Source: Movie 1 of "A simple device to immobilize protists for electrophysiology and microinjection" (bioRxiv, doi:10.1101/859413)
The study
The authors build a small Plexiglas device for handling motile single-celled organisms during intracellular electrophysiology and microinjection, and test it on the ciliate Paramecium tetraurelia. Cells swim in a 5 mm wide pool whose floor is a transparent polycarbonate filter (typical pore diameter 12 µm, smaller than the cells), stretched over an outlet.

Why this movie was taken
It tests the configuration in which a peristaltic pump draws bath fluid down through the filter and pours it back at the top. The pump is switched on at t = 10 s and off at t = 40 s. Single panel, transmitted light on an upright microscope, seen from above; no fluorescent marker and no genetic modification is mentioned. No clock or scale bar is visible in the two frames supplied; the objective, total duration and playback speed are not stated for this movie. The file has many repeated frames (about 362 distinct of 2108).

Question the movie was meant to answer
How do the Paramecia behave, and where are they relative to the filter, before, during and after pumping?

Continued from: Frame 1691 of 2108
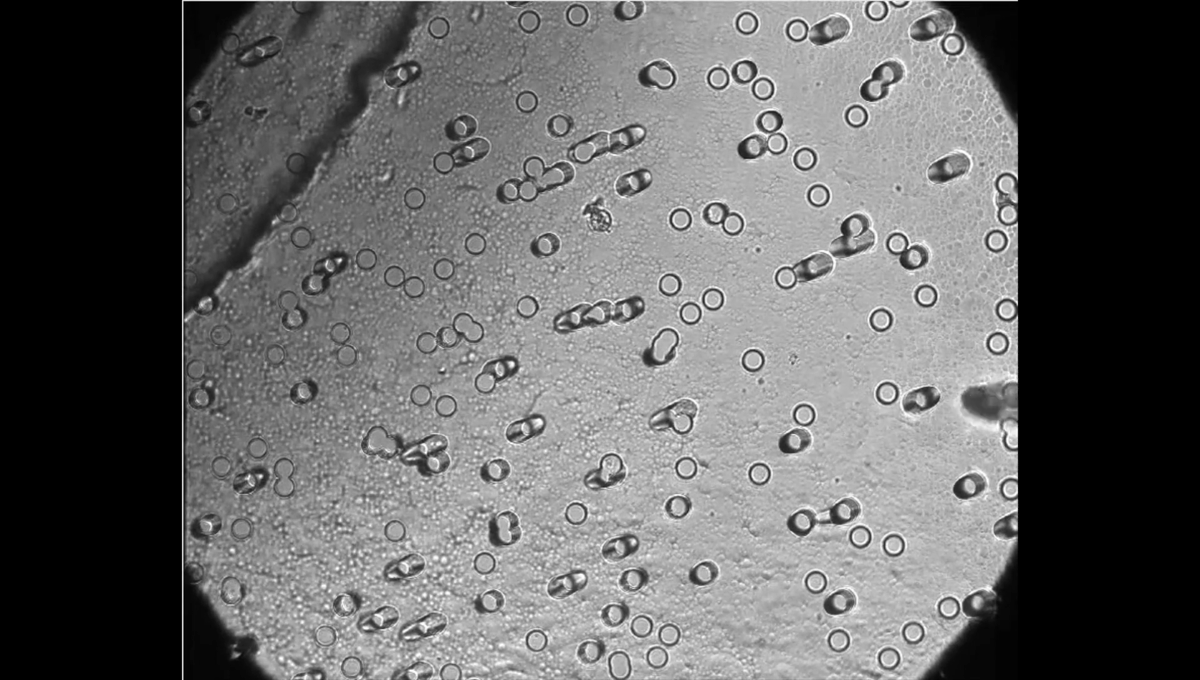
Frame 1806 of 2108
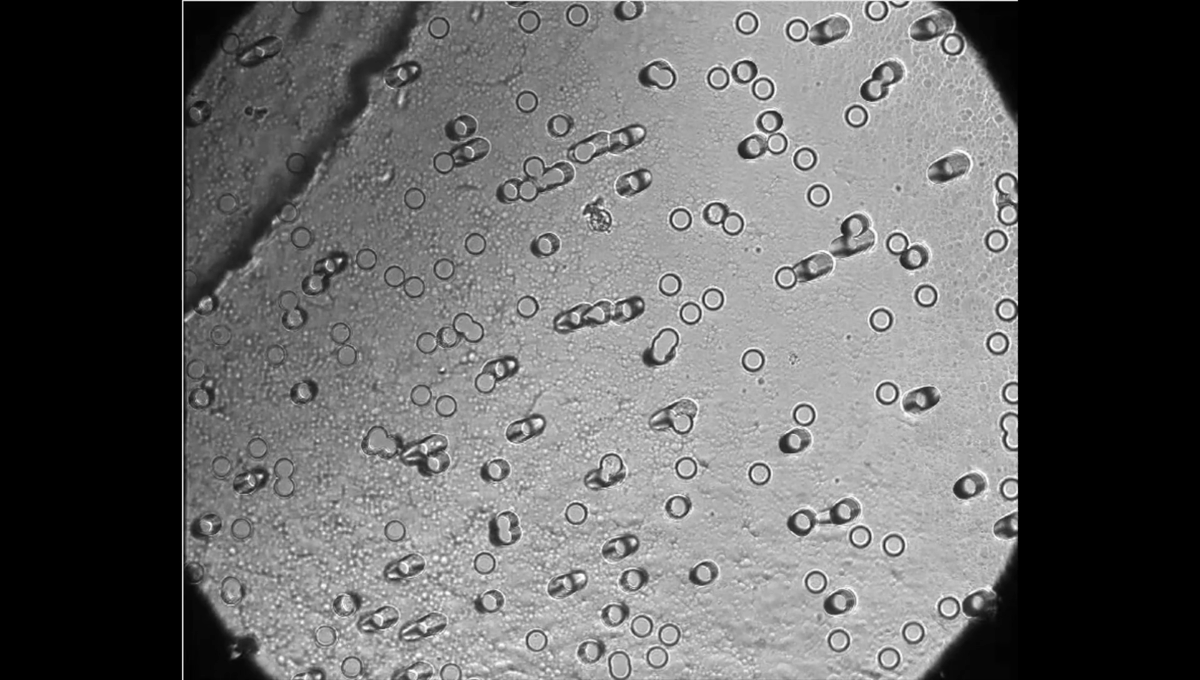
The Paramecium leaves the filter soon after its probable avoiding reaction, as expected if its cilia return to the forward beat. Only its dark rear end was still in the field, and within about 0.2 s if playback is real time that end slips out too. Known ciliate physiology would explain this: once calcium is cleared from the cilia, the stroke reverts and the cell swims off in its new direction. The rear end being last to go fits the earlier suggestion that the anterior had swung round to point outward.

The pores it partly covered are exposed again, with no visible cell remnant, so contact neither trapped it nor obviously damaged it. No other cell comes into focus and no clear moving shadow passes for the remaining 3-4 s. Without suction, visits to the floor thus look brief and occasional, and this small field is often empty even though cells are swimming in the pool.

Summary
Paramecium swims by ciliary beating, and fluid drawn through pores narrower than the cell opposes this propulsion with drag and local suction. Times assume real-time playback, which agrees with the filter's shift at about 10 s and its last pump pulse at 40-41 s. Before pumping, one cell passed above the filter as a blurred shadow and none settled. From about 11 s a cell slid along the floor, slowed and left. A second was arrested over pores near the dark edge by about 18 s, and a third, curved cell by about 22 s. The edge cell broke loose at about 24.5 s and was recaptured nearby by 27 s. Two further cells came down from above, at about 29 s and 36 s, and escaped. Both held cells left their pores at about 41 s and swam off; the curved one straightened. Until about 47 s cells paused, reversed, turned and lifted off the floor, then the filter was bare. One cell crossed high above at about 54 s, and another visited at 55-56 s, probably made an avoiding reaction, and left.

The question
The movie answers this well for one small field. Before pumping (frames 1-201), a cell swims above the focal plane and none rests on the filter. During pumping (431-1091), cells reach the filter in focus; two become anchored over pores, though at least three others escape, so capture is selective and sometimes temporary. At switch-off (1251) both held cells leave within about half a second and can be followed: the edge cell slides out along the floor, and the curved cell swims up out of focus and later returns (1301-1376). Recovery of swimming is therefore shown for both, although long-term health is not. Afterwards (1606-1806) the filter is bare, apart from a swimmer passing above and one brief visit.

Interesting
1. Holding seems to depend on which body parts meet pores. The edge cell swung about one end, and another cell escaped despite covering several pores. Two well-placed anchors may resist thrust best. Moderate confidence; test by tracking cells on filters with patterned pore spacing at graded flow.

2. The curved cell shortened by about a tenth and bent, then straightened within about half a second of release; the edge cell shortened after losing one anchor. This suggests an elastic cortex. Moderate confidence, because tilt or active contraction could contribute. Test with side-view imaging, stepped suction and calcium-channel mutants.

3. After pumping, cells paused, backed up and turned sharply at the floor, in sequences that match avoiding reactions. Contact may quiet cilia or trigger calcium-dependent reversals, or suction may leave a lasting change in excitability. The movements are clear; their cause is uncertain. Test by comparing turning rates with unpumped controls, recording membrane potential and using pawn mutants, which lack the ciliary calcium current.

